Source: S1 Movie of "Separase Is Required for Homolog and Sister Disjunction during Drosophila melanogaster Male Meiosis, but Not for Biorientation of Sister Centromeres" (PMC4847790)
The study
The authors deplete subunits of the separase complex (a protease complex) specifically in Drosophila melanogaster spermatocytes, by transgenic RNAi or targeted protein degradation, and use fixed preparations and live imaging to test what separase does in the two meiotic divisions.

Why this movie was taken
It is the control, without depletion, for comparison with a movie of spermatocytes depleted of the separase subunit THR. Testes were dissected and opened in culture medium to release cysts; a cyst normally holds 16 interconnected spermatocytes. Cells express EGFP-tubulin (microtubules and spindles) and His2Av-mRFP (a histone, marking chromatin). In the frames tubulin appears green and chromatin magenta; this colour assignment is inferred from the tags. Single panel, spinning disc confocal, stacks of 24 planes 1 µm apart, one per minute; the printed clock runs from 0 to 200 min. Scale bar 10 µm.

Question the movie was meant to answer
In control spermatocytes, how do the spindles and chromatin behave during the first and second meiotic divisions, and how is chromatin distributed between the daughter cells?

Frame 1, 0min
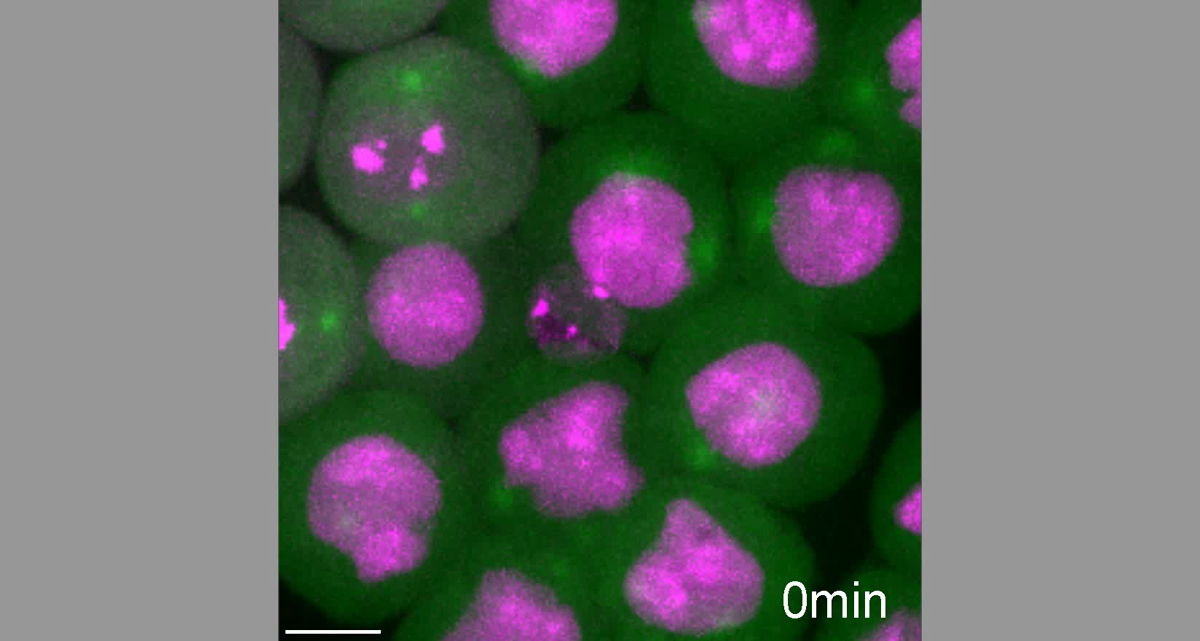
These are Drosophila primary spermatocytes, germ cells that grow through a long G2-like prophase and then divide twice without replicating DNA in between. Known from other work, males make no crossovers: dedicated conjunction proteins hold homologs together as bivalents, while sister chromatids stay joined at their centromeres until meiosis II. Homologs should part in the first division and sisters in the second. Separase, made of the protease SSE and its partner THR and restrained by the securin PIM, is normally unleashed at anaphase; this undepleted control sets the baseline for asking which separations need it.

Most cells here are still in late prophase I. Their large nuclei retain a broad pool of His2Av with denser chromatin patches, and tubulin foci, probably centrosomal asters, sit close to several nuclei, some of which are indented or lobed. One cell is further on: its chromatin has condensed into three large masses plus a small dot, fitting the two major autosomal bivalents, the sex chromosomes and the tiny fourth, between two opposed asters. Its cytoplasm also carries His2Av signal, so the soluble nuclear pool has probably escaped through a permeabilised envelope, as in prometaphase I. The neighbour at the edge looks similar. The small, sparsely labelled nucleus among them is of uncertain identity.

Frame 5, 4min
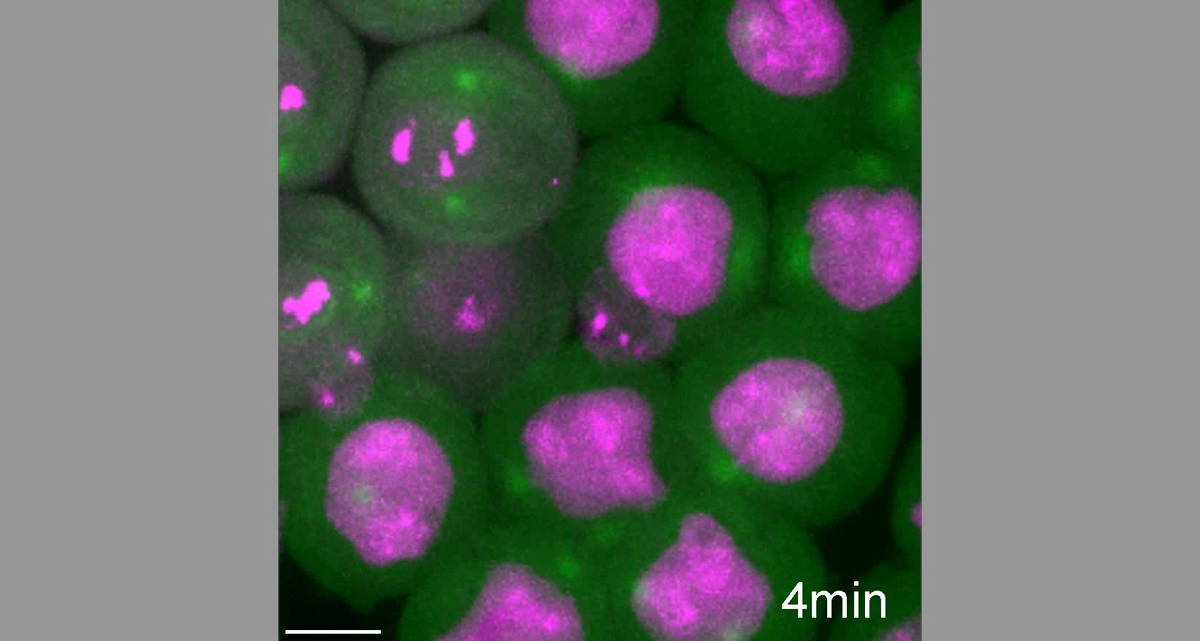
A second wave of entry into meiosis I is under way: the spermatocyte just below the most advanced cell has lost its nuclear His2Av pool. That pool is intact at 1 min, visibly diluted at 2 min and mostly gone by 4 min, leaving a small chromatin mass in a faint halo. The cytoplasm now looks more like that of the prometaphase cells, supporting the earlier idea that unbound histone leaks out once the envelope becomes permeable, probably as CDK1 disassembles nuclear pores. Known from other work, membranes persist around the fly spermatocyte spindle, so this need not be complete envelope removal.

In the advanced cell the bivalents are still jostling: two masses draw together around 2–3 min and separate again, fitting unstable kinetochore attachments, with no anaphase. Its neighbour's chromatin is more tightly clustered, perhaps congressing. Other nuclei keep their pools, so entry is staggered. Another small, sparsely labelled body has appeared between cells, identity unknown.

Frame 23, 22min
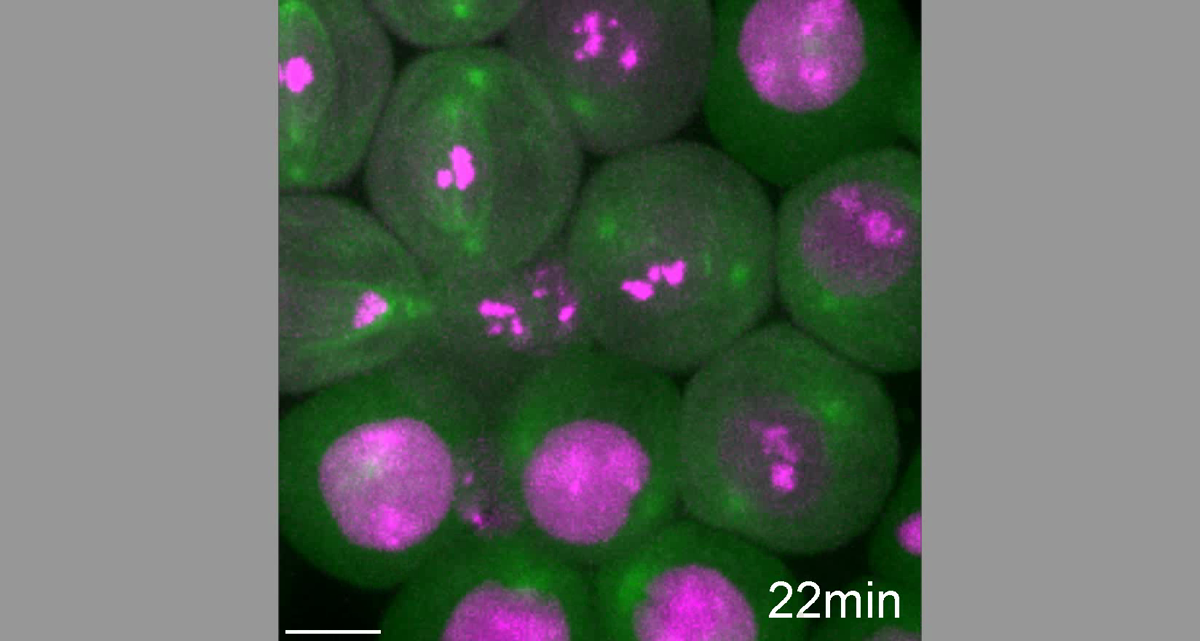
The first anaphase I has begun. In the left-edge cell the chromatin stays clustered through 19 min, strings out along the spindle at 20 min, and from 21 min forms a wedge that lies about 6 µm nearer the one visible pole by 22 min. Kinetochore fibres are probably pulling homologs apart after APC/C activation frees separase, though the sister half would lie outside the field, so segregation cannot be scored.

The former lead cell has gathered its bivalents into a compact midzone cluster by 10 min and held them there, while its poles moved apart and spindle fibres strengthened. This looks like metaphase I, probably awaiting checkpoint satisfaction.

Four more spermatocytes have entered division in staggered order. The central one loses its nuclear His2Av pool between 10 and 16 min, condenses clumped bivalents and lines them up between opposed asters by 22 min; three others follow. The cell that entered at 4 min lies deeper, so its tubulin looks faint, but an aster sits beside the left-edge cell's pole and a weak spindle extends from it toward the clumped bivalents. A small body overlaps it. Such bodies shift between spermatocytes without showing this sequence, so perhaps they are somatic cyst-cell nuclei.

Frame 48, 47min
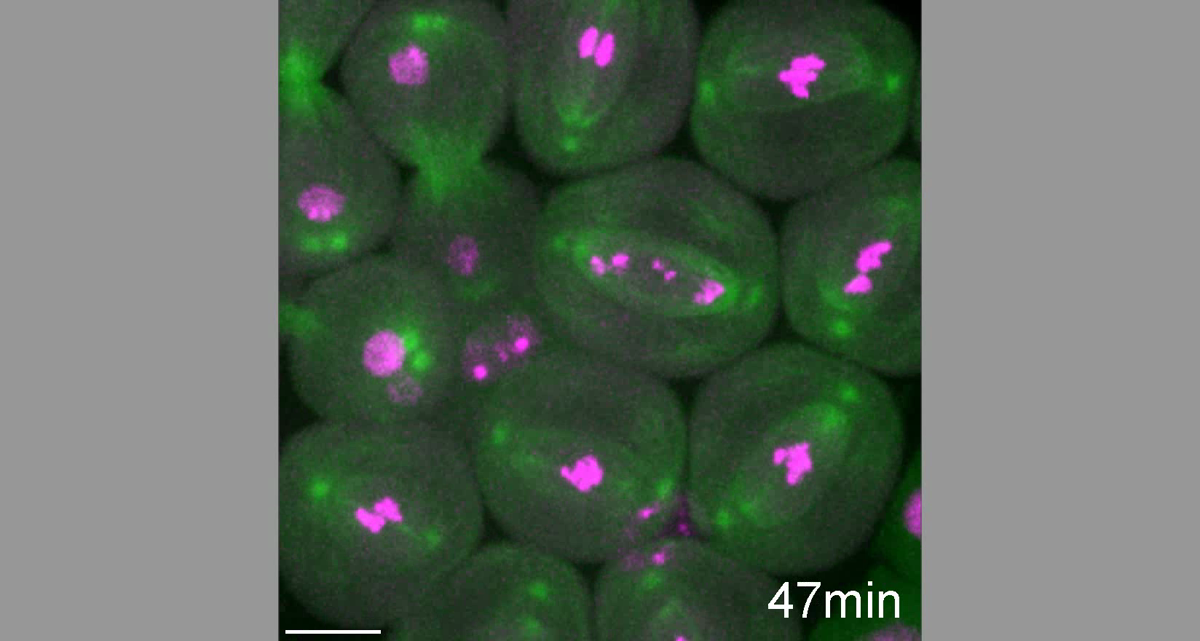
Separation of homologs and completion of meiosis I are now visible. In the former lead spermatocyte, chromatin is still in the midzone at 30 min, breaks apart at 31 min and forms two polar masses by 34 min. The masses are about 20 µm apart by 47 min, while central spindle microtubules gather into a tight waist, probably squeezed by the cytokinetic ring. This time both daughters are in view, and neither shows obvious lagging chromatin.

The telophase nuclei round up and blur as chromatin decondenses. Tubulin foci beside several have split in two, so centriole pairs are probably parting to build meiosis II spindles.

The deep cell that entered at 4 min divides too. Its chromatin leaves the midzone at 33–34 min, about 30 min after pool loss, and by 36 min two masses lie about 14 µm apart on either side of the overlying somatic nucleus. The right one then fades, probably sinking below the imaged planes.

The central cell reaches anaphase at 46 min, about 33 min after losing its nuclear pool; small fragments still between its poles at 47 min may simply be late travellers. The top cell's paired rods lie along the spindle, suggesting stretched bivalents rather than anaphase. Nearly all other cells have entered division.

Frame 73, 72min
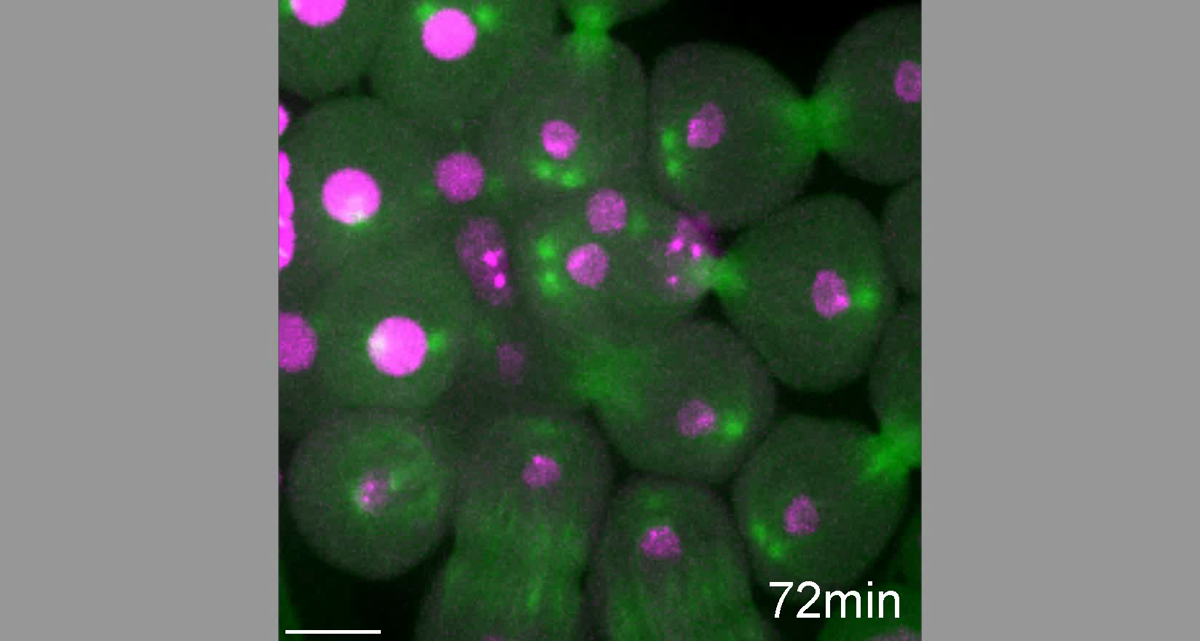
The cells complete meiosis I as a staggered wave: every spermatocyte still at metaphase I or mid-anaphase at 47 min now has separated chromatin. The central cell's trailing fragments have joined its polar masses by 49 min, so they were late travellers. Other cells take only about 2–3 min from breaking alignment to two polar masses, as expected if separase acts abruptly, though its activity is not imaged. Each does so about 30–33 min after losing its nuclear pool. Central spindles are then pinched into narrow bridges; known from other work, these become ring canals. Where both daughters are visible, the two masses are of similar size. The extra nucleus over the central cell's left daughter appears as a faint spot from 51 min and keeps moving independently, so it probably belongs to a deeper cell, perhaps the right daughter of the cell that entered first.

The earliest daughters are in interkinesis. Their nuclei swell to about 6 µm and brighten with His2Av, probably as resealed envelopes reimport histone. Centrosomes move apart around these nuclei, opposite each other in the uppermost cell, preparing meiosis II spindles. The stacked, smooth, intensely labelled bodies that slide in at the left edge from 62 min have no asters, so they are more likely spermatid nuclei of another cyst than dividing cells.

The oval, two-dotted body never divides, supporting a somatic identity.

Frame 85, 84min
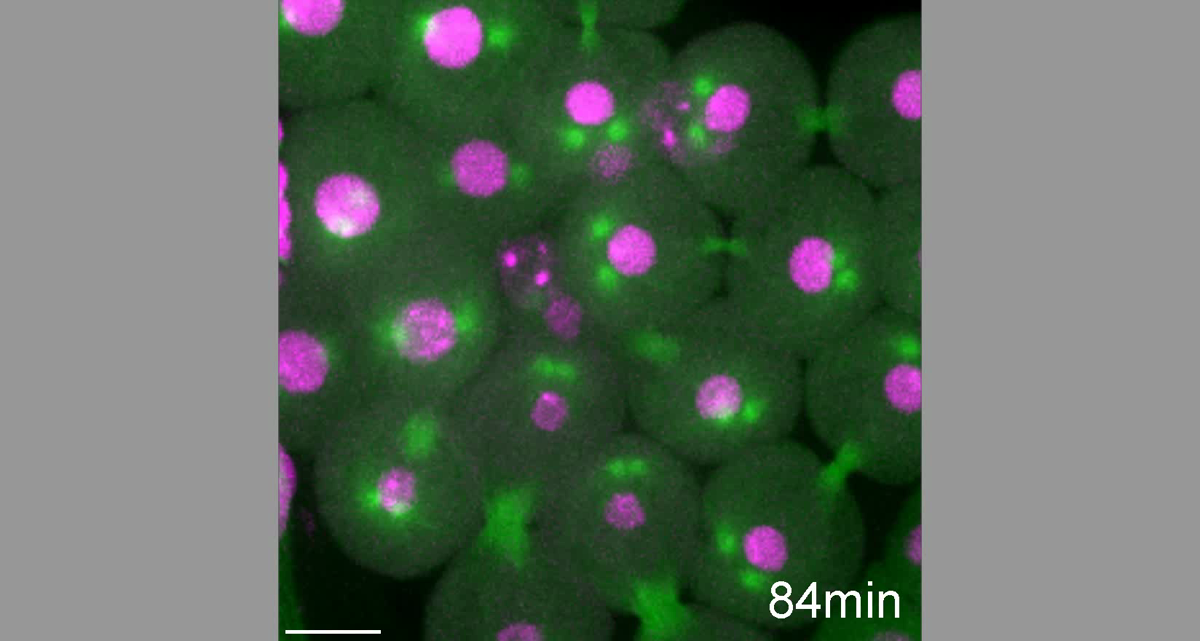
The earliest daughters appear to be entering meiosis II while the last cells finish meiosis I. In one left-hand daughter, the nuclear His2Av pool is still bright and uniform at 82 min. By 84 min it is dimmer and mottled, with asters on opposite sides, so the envelope is probably becoming permeable as in the first division. Sister chromatids have not visibly separated.

The other daughters advance through interkinesis. Many nuclei grow and regain His2Av, and paired centrosomes move from about 2.7 to 4.7 µm apart in the central daughter. Each focus presumably holds one centriole, since centrioles do not duplicate between the divisions. Whether separase helps split the pair cannot be judged here.

The two lower telophase cells constrict their broad central spindles into tight waists, while older bridges thin further, consistent with completing cytokinesis and ring-canal formation.

A multi-dotted body shifts over 10 µm across spermatocyte boundaries, supporting a separate, probably somatic, nucleus.

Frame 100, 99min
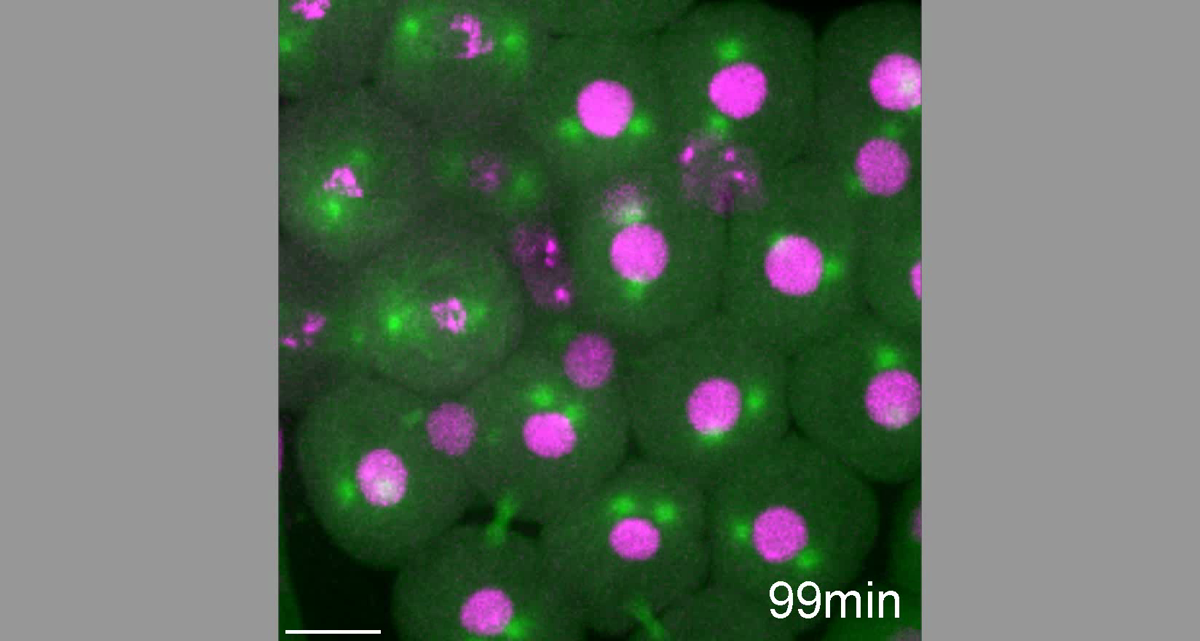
Meiosis II entry is now clear and staggered across the left-hand daughters, confirming the early sign at 84 min. That first cell loses its remaining nuclear His2Av pool by 89 min, revealing small chromatin clumps that gather between opposed asters by 92–96 min. Its upper and left-edge neighbours follow at about 89–92 min, and another still has a pool at 94 min but only faint chromatin at 99 min. The chromatin is more finely divided than the large bivalents of meiosis I, fitting separated homologs whose sisters should still be joined at their centromeres. None shows anaphase II, so retained cohesion is inferred.

Later daughters remain in interkinesis. The lower central nucleus grows from roughly 4 to 5 µm and brightens, probably by histone import, while centrosomes in the central daughter reach opposite sides of its nucleus. Tubulin disappears from the older intercellular bridges by about 92–94 min and thins in the lower ones, as central-spindle remnants presumably disassemble; this does not show that the ring canals close.

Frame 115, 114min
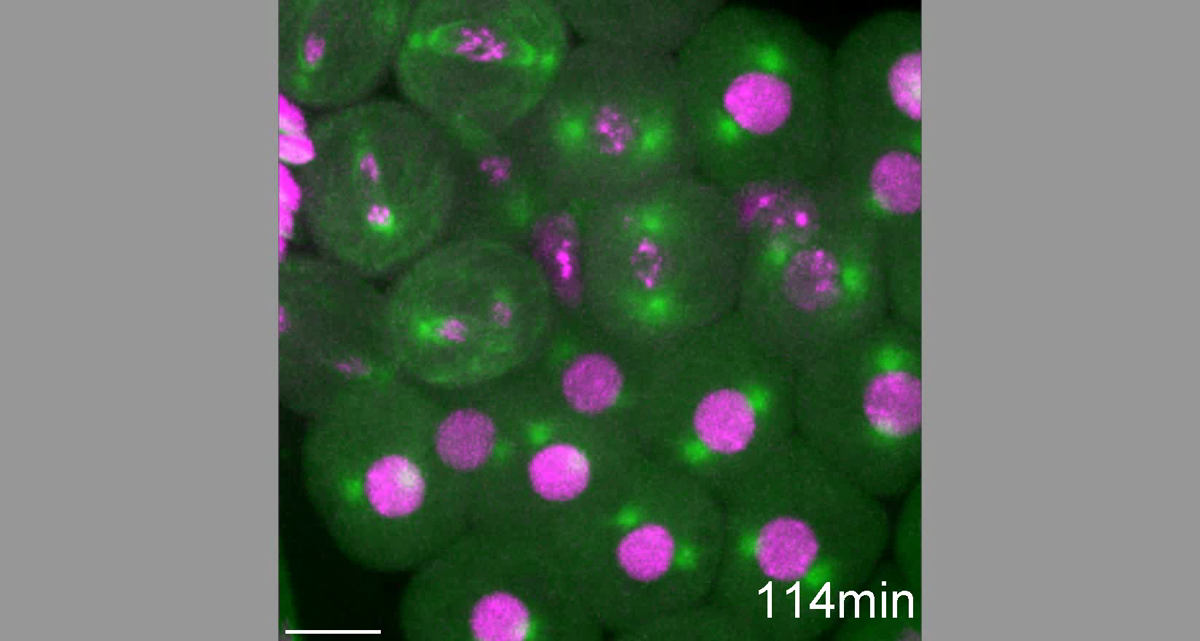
Anaphase II has begun, so sister chromatids are now parting and cohesion retained through meiosis I has presumably been lost. The first left-hand daughter compacts its chromatin into a tight metaphase plate by 104–106 min. It splits into two masses at 108–109 min, about 23 min after losing its nuclear pool, and they are some 5 µm apart at 114 min. Its left neighbour follows by 112 min, after a similar delay, without obvious lagging chromatin in either. The upper daughter stays aligned until 113 min, then stretches along its spindle, probably starting anaphase. Known from other work, shugoshin (MEI-S332) shields centromeric cohesion until this stage; separase activity is inferred here.

The wave of meiosis II entry advances into the centre: the central daughter loses its His2Av pool between 106 and 112 min, its upper neighbour at 109–112 min, and its right neighbour is dimming by 114 min. The deeper nucleus overlapping the central daughter loses its pool a little earlier, at about 102–104 min, leaving only faint specks, as expected for a daughter of an earlier-dividing cell. The farthest daughters remain in interkinesis. Tubulin has gone from the lower bridges.

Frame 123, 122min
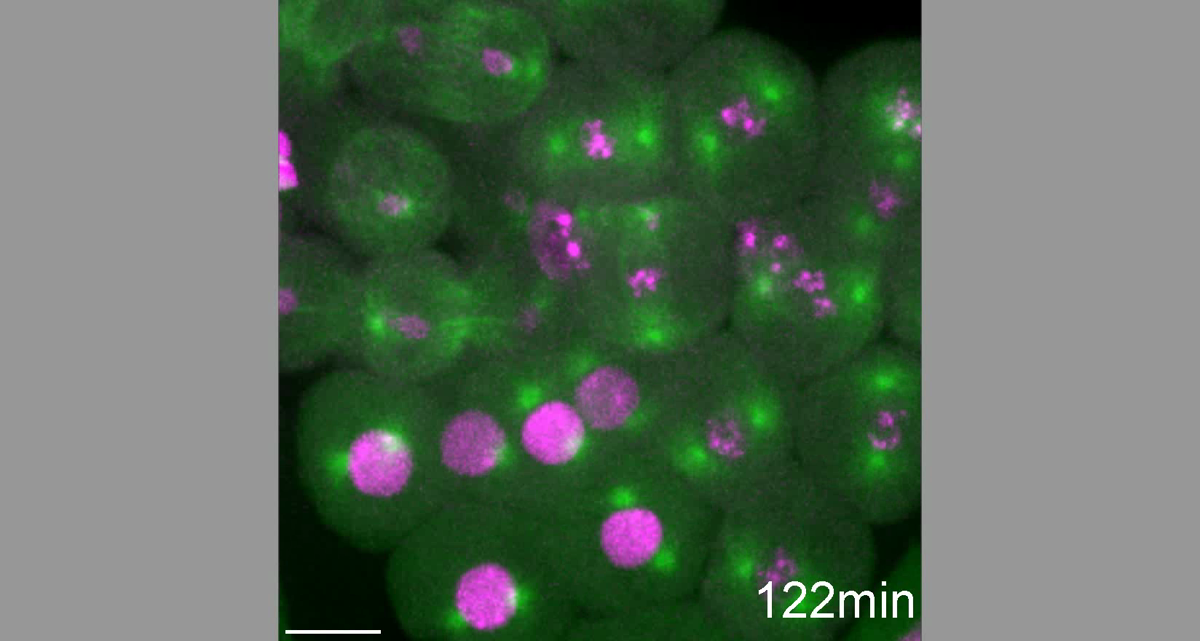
Meiosis II is now running at both ends: sister chromatids move to opposite poles in the leading cells while a burst of entries sweeps the right-hand daughters. The upper daughter, stretched at 114 min, has two chromatin masses by 115 min, and they are about 9 µm apart at 122 min, confirming anaphase II. In the lower of the earlier anaphase cells, the masses part from about 5 to 12 µm with no obvious laggard, while microtubules converge between them, probably forming the central spindle for cytokinesis. The faint, deeper left-hand daughter that entered at about 96 min separates its chromatin at 118–119 min. One sister mass in the left neighbour fades, probably leaving the imaged planes.

At least six right-hand daughters lose their nuclear His2Av pools at about 115–122 min, exposing fine clumps between opposed asters. The central daughter's upper neighbour gathers its chromatin more tightly. In the central daughter, the chromatin gathers into one cluster between its poles. A faint piece appears near its upper aster by 121–122 min, but it lies where the deeper nucleus was, so it probably belongs to that cell, which entered earlier, rather than being an uncongressed chromosome. Six lower-left nuclei remain in interkinesis.

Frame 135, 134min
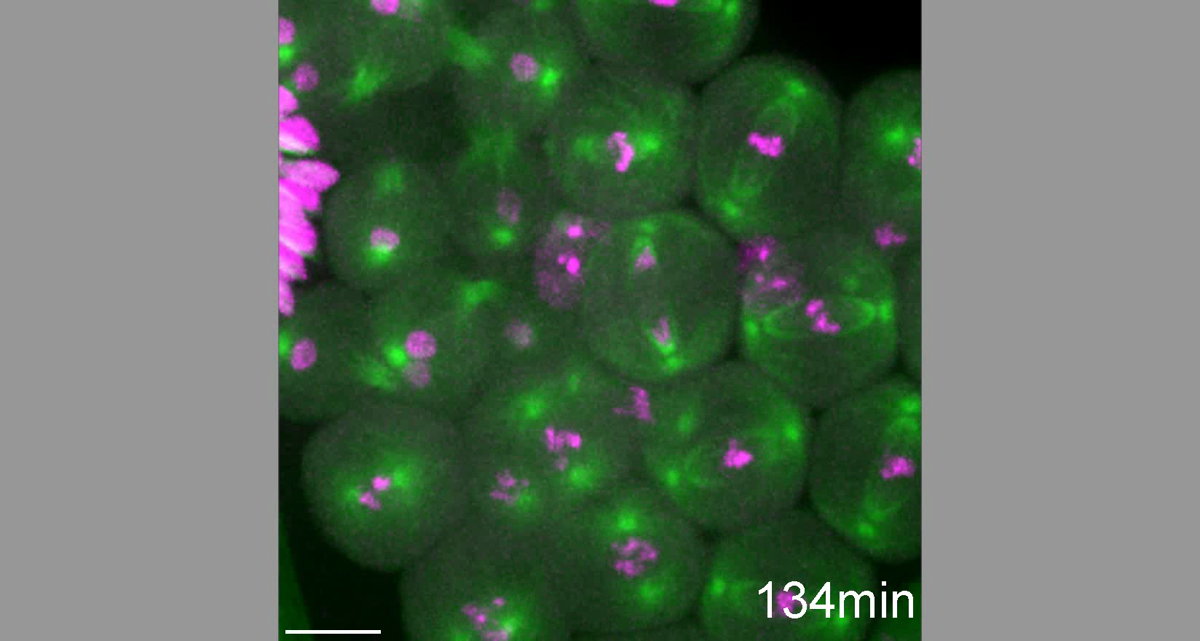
The remaining daughters commit to meiosis II, so the wave of entry now spans the visible group. The six lower-left nuclei lose their His2Av pools over about 124–130 min, exposing fine chromatin clumps between asters, while many right-hand daughters gather chromatin midway along strengthening spindles, approaching metaphase II.

The central daughter holds its chromatin in one midzone cluster until 132 min, breaks it at 133 min and has two wedge-shaped masses about 8 µm apart by 134 min. Sister chromatids therefore part about 25 min after pool loss, close to the delay in the leading daughters. The small piece near its upper aster never joins this cluster: it splits in two at 125–126 min, stays 5–8 µm from the cluster, and one part drifts sideways past the aster by 129 min. It is probably the deeper, earlier daughter going through its own anaphase II, about 22 min after losing its pool.

The leading left-hand cells finish meiosis II. Their compact nuclei round up beside bright tubulin foci, probably the single centriole of each future spermatid, and midzone microtubules condense into a bundle as cytokinesis presumably proceeds.

The intensely labelled, tapered nuclei at the left edge lie parallel with tubulin stripes between them, so they are probably an elongating spermatid bundle from another cyst.

